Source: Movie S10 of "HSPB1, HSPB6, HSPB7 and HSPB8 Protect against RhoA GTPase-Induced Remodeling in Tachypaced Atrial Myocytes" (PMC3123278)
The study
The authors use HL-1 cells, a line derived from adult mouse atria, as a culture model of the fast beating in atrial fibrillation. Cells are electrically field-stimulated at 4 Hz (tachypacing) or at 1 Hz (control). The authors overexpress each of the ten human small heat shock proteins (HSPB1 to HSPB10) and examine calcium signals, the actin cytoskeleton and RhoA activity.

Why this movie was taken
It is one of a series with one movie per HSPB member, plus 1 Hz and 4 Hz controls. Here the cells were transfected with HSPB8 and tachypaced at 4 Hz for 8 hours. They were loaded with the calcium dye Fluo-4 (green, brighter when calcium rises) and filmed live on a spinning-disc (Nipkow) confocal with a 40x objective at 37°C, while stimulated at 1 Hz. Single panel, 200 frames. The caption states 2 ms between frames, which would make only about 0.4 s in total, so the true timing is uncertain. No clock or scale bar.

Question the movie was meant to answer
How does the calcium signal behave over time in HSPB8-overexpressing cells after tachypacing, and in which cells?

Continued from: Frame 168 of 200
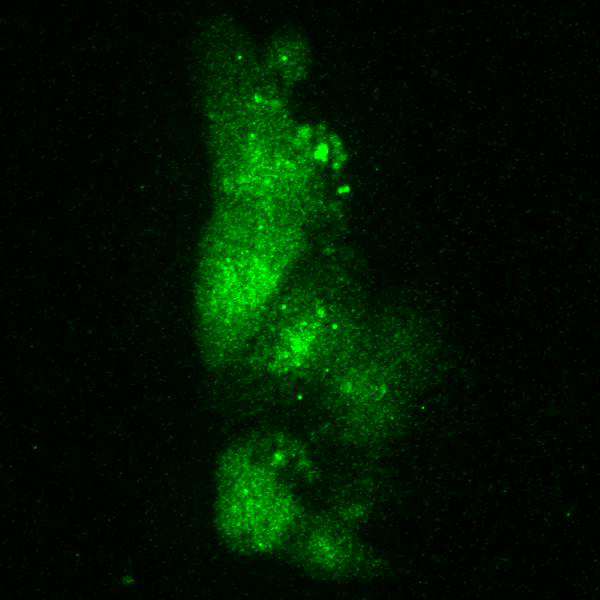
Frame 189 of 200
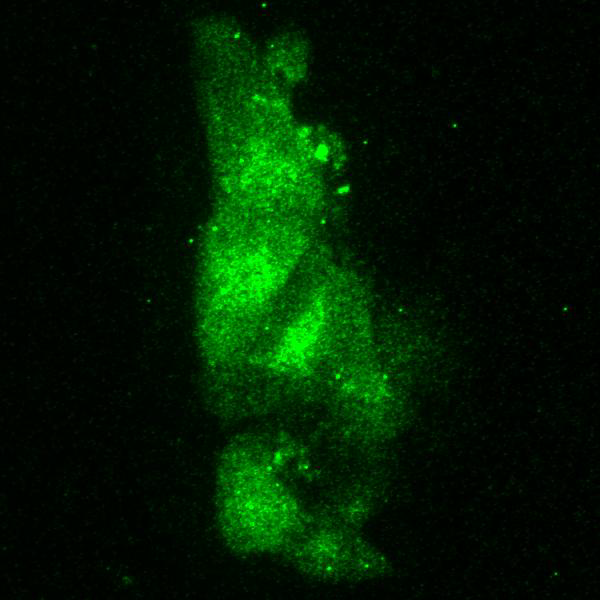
The upper and middle myocytes finish clearing their sixth transient, rest, and then fire a seventh. The slower neighbour takes until about frames 182 to 185 to level off, and the dim band between it and the cell above reopens. Fluo-4 then rises from about frame 187 and, by frame 189, fills both cells, the top cells and the central cell, whose flank and core brighten together. This keeps the 30-frame rhythm through seven beats without a skip. The top and central cells show similar rises and the same resting level each time.

Two cells show strain. The rounded lower cell never recovered from the sixth beat: it holds about a third above its previous resting level until frame 187, then rises again on top. The slower neighbour's resting signal is its highest yet. It needed about 15 frames to clear half its sixth rise, against 7 to 9 in its first. In rat ventricular myocytes, leak through ryanodine receptors can slow decay and also cause calcium waves (PMC4785612), so leak is a possible link, as is weaker SERCA.

The small cell and the tapered cell also respond, while the right-flank cell barely does.

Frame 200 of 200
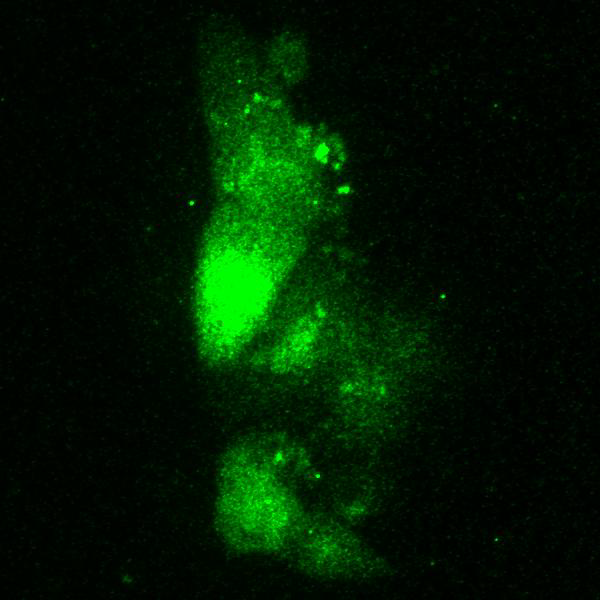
The slower neighbour now breaks from the shared rhythm with an extra calcium rise of its own. Its seventh paced peak was already its highest. Around frame 193 the transient starts to fade at its lower end, but from about frames 193 to 195 Fluo-4 climbs again in the middle of its lower half. The rise then spreads toward both ends, reaching the lower cytoplasm by about frames 197 to 199 and the upper edge of the oval by about 198 to 200, when the signal saturates over a broad patch. Meanwhile the central and top cells clear their seventh transient normally, so neither a new stimulus nor brighter illumination explains it.

A local start and outward spread over several frames, unlike the whole-cell jump of a paced beat, suggest a wave of spontaneous sarcoplasmic reticulum release. IP3-receptor release, or influx through a membrane damaged by light or pacing, is also possible. In this cell it follows a beat-by-beat slowing of calcium removal, which may have left it overloaded or leaky.

The rounded lower cell also stays high, without recovering. The neighbour's event does not visibly spread to adjoining cells before the movie ends, so whether the cell recovers, and whether HSPB8 matters, stays open.

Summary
These HL-1 atrial myocytes convert excitation into calcium transients. From other work, L-type calcium entry triggers sarcoplasmic reticulum release, then SERCA and the sodium-calcium exchanger clear the cytosol. After resting through frame 7, the upper and middle myocytes fired seven transients, at about frames 8, 38, 68, 98, 128, 158 and 188, never skipping. The 1 Hz and 4 Hz control movies also beat every 30 frames, so each beat almost certainly follows the 1 Hz stimulus. A frame then lasts about 33 ms and the movie about 6.6 s; the stated 2 ms is implausible.

Each rise was fast and appeared simultaneous, whereas clearance was slower and cell-specific. The central and top cells repeated the same half-decay (about 7 to 8 and 9 to 12 frames) and resting level throughout. Others did not. The tapered lower cell held its first rise for some 35 frames, then drained to about half by frame 95. The small cell added late local rises in the third and sixth beats, and the central cell one in the fourth (frames 100 to 106). The rounded lower cell failed to recover after the sixth beat. The slower neighbour cleared its body ever more slowly, from a half-decay of 7 to 9 frames to about 15, and from frames 193 to 195 developed a spreading extra rise that saturated by frame 200.

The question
The movie answers this partly. After tachypacing, the upper and middle myocytes still produce a large transient with every stimulus, without obvious alternation. The lower pair also responds to most beats, by about 15 to 35% on shifting resting levels, and the right-flank cell hardly at all. Typical fluorescence rises over rest are about 0.5 to 0.8 here, against about 1.6 in the 1 Hz control movie and 0.3 in the 4 Hz one, so cycling looks partly preserved. This compares single fields, however, and a second HSPB8 field (mock siRNA treatment) gave only about 0.2 to 0.4, no more than the siRNA-treated one. HSPB8 is unlabelled, so responses cannot be matched to its expression. Rhythm is preserved, but control of calcium between stimuli is not uniform.

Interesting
First, individual cells lost control of calcium while still captured by pacing: local extra rises in the central cell, small cell and slower neighbour, and sustained elevation in the rounded and tapered cells. I am confident of these events, less of the cause. Spontaneous sarcoplasmic reticulum release is likely for the spreading ones; IP3-receptor release or influx through damaged membrane is possible. Longer recordings at lower light, with ryanodine- or IP3-receptor blockers, calcium-free medium and a membrane-integrity dye, could separate these.

Second, the slower neighbour's decay lengthened before its final wave-like rise. Ryanodine-receptor leak can slow decay and cause waves in rat ventricular myocytes (PMC4785612), so leak could link the two, though one cell cannot show this. Caffeine pulses, SERCA inhibition and tagged HSPB8 would test it.

Third, the slower neighbour's oval and the central core, which look like nuclei, rise in step with their cytoplasm, without the lag of several frames expected from nuclear calcium in rat ventricular cells (PMC6373492). They may be thick regions, or nuclei seen through cytoplasm. A nuclear stain with cytosolic and nuclear calcium sensors would settle it.

